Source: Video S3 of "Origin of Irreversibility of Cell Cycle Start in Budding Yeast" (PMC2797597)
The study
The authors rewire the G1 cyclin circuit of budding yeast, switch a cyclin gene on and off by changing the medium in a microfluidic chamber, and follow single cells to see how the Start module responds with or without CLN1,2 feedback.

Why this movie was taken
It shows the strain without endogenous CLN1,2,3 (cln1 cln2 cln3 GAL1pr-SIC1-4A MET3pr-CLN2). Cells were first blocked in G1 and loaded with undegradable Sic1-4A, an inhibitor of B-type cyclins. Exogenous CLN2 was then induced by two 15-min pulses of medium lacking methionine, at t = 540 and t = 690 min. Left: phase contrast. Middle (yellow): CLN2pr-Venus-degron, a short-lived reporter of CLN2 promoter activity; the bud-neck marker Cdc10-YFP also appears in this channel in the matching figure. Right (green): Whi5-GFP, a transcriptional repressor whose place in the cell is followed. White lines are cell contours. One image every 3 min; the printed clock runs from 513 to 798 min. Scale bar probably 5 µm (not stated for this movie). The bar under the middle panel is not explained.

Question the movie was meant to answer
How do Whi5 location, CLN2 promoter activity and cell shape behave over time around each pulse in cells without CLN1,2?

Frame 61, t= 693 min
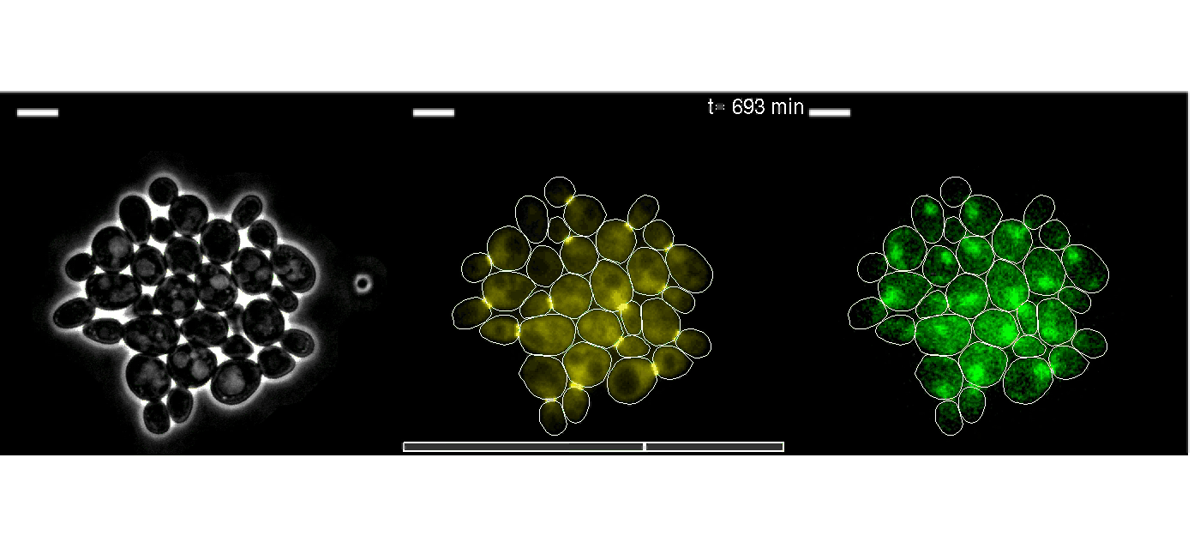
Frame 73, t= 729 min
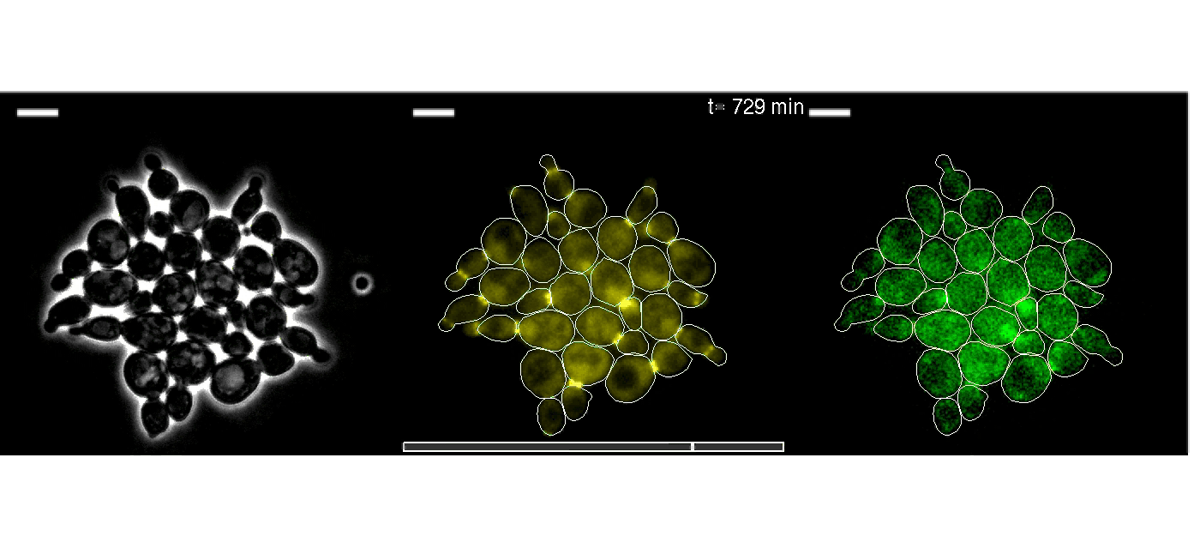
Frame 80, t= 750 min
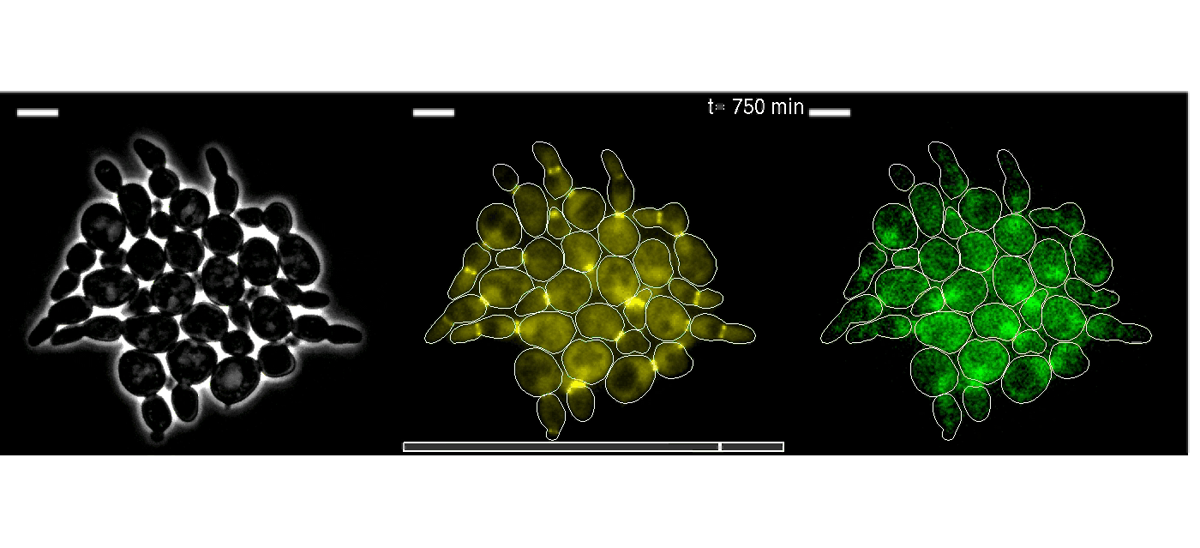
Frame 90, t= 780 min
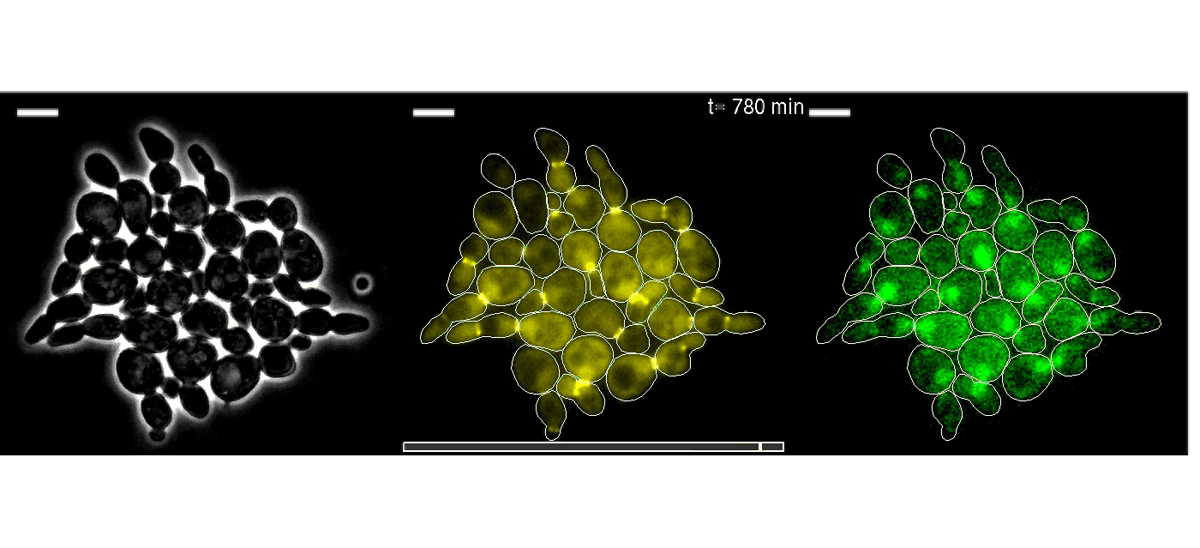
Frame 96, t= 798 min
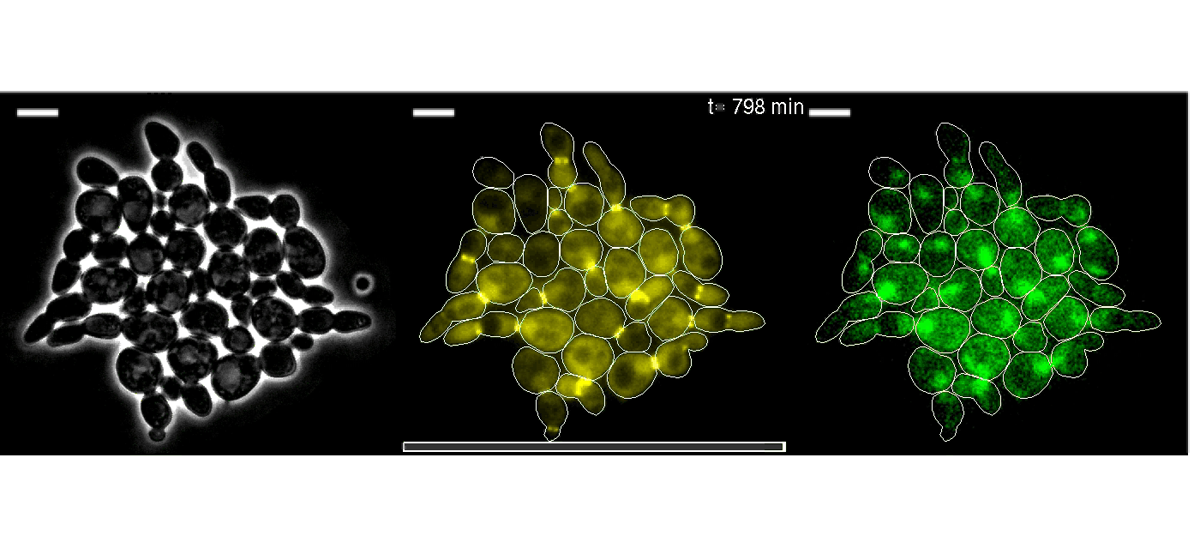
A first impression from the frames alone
The second Start makes buds mainly on the anucleate-looking first buds, giving chains. Seen: after the second pulse, outgrowths appear at the far ends of first buds by 723-729 min and lengthen through 750 min, several with a new Cdc10 band at the junction. The Whi5-marked nucleus is in the mother, so polarity is switched on in a compartment that mostly shows no Whi5 spot. Inference: Cln2-Cdk1 or polarity factors pass through the open neck, and the bud tip outcompetes the mother cortex, perhaps through a retained landmark or leftover polarity proteins.

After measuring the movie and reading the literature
Second Start puts most new buds on buds
In one movie of yeast cells that had a bud but were blocked from dividing, a second push through Start put a new bud on the old bud in 12 of 16 mother-bud pairs, giving chains; in two of those 12 the mother budded as well.

The tests the causal claim needs could not be made: there is no polarity marker, tagged Cln2, independent nuclear marker or bud-site mutant, and no second two-pulse movie. What follows is a count from one movie, with an untested cause.

Yeast normally divides before it buds again. Here Sic1-4A blocks division and Cln2 is pulsed twice, so budded cells meet Start again. I assigned a first bud to each of 16 mothers and followed every pair. The first bud carried a new Cdc10 ring in 12 of 16 pairs. The mother also carried one in 2 of those 12 (L and M), and never carried the only one. Two pairs budded beside the old neck and cannot be assigned, and two showed no clear rebud. Tips appear 30 min after the pulse, as in round one. Eight of ten measured rings lie near the far pole, one is lateral and one oblique, though hand-placed bud centres favour small angles.

Were those buds without nuclei? Only L had a distinct Whi5 nucleus in each half, and there both halves budded. This fits separation freeing the mother, but it is one case, and M contradicts a simple rule: both halves budded without a bud Whi5 spot. Whi5 is a weak witness here. It is dispersed while tips emerge, buds are dim, and the corrected map misses nuclei in several mothers too. Most nuclei lay close to the neck. D and K, counted as undivided, lost old-ring contrast as M did.

Does the bud win beyond geometry? Against area, ten of ten is very unlikely; against free outline, of which buds own about 62%, p is 0.005, and about 0.03 by hand if H counts against. Neighbours are not independent and the unclear pairs are mostly interior, so crowding remains a strong rival.

S4 also forms buds on buds, with some later mother buds, uncounted. S1 shows none. S2 has pear-shaped cells budding at their point, so it is not a clean negative.

The paper states "rebudding of the already budded cells", pictures one chain in Fig 4A and plots the bud/mother ratio in Fig 6C. The nearest other paper opened reports distal rebudding without cytokinesis after Cdk1 inhibition. What is left is the count of sites and two exceptions. The first reader's observation stands; passage of Cln2 through an open neck and a retained landmark remain guesses.

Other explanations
1) Free space or crowding as main cause, 35%. For: buds own about 62% of free outline; the unclear pairs N, O, P lie in the interior with no free outline; first-round buds also pointed outward. Against: outline p=0.005 (0.03 with H against), but pairs are neighbours and not independent; C budded toward the cluster.
2) Nuclei already in, or entering, first buds. Seen in L only, about 15% for a minority of others. Whi5 leaves nuclei while tips emerge (about frames 67-80), hiding migration. Bud signal is dim, and the YFP-subtracted map also fails to show a distinct nucleus in several mothers that must have one, so a missing bud spot is weak evidence. Weak late residuals in buds A, F, J.
3) Divided or partly divided pairs budding as separate units: likely L, possible M, D, K; old-ring contrast at frame 80 is above 2 in 11/15 and below 2 in D, K, M, O. Contours and Venus contaminate this measure.
4) Regrowth of the old bud with a constriction: under 5%; fresh narrow tips and new rings.
5) Mother buds hidden by focus or crowding: could add a few; small out-of-focus objects near H and inside the cluster.
6) Contour or display artefact: excluded by raw phase plus Cdc10.

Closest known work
Source PMC2797597 (opened): reports the rebudding and pictures one chain. Nearest other paper, PMC10120774 (opened by keyword): metaphase-arrested cdc28-as1 yeast rebud without cytokinesis after Cdk1 inhibition, and the new buds are "nearly always distal to the old bud site". Same: rebudding without division, distal site. Differs: mitotic arrest, inhibitor, fixed cells; the passage was cut, so I cannot say whether those buds sit on mother or first bud, and it may already cover this. PMC3582507 (opened by keyword): Gps1 prevents Cdc42 rebudding inside the old neck, in dividing cells. PMC3730058 (abstract only): septins inhibit Cdc42 locally. Left as new: the bud-versus-mother count (12/16, 2/16) in the Sic1-4A two-pulse case and the L and M exceptions. Multi-budded cdc4/cdc34 and clb1-6 cells are recalled, not read.

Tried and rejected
A check failed on image width; a check failed after its area and outline results, and angles were redone in a check. Top/median Whi5 ratio is unusable in dim buds. Late green spots at new necks follow the yellow ring, so are probably Cdc10-YFP in the green channel. Old-ring contrast cannot prove or exclude separation. Merged contours defeated automatic tracking; lineages were assigned by hand. Corrected from my first version: old-ring count is 11/15 above 2, not 10/15, and those below are D, K, M, O; S2 is not a clean negative; angle bias stated. Not run, because the call budget is spent: blind rescoring, S4 site count, full outline null with H and O, old-ring time course.

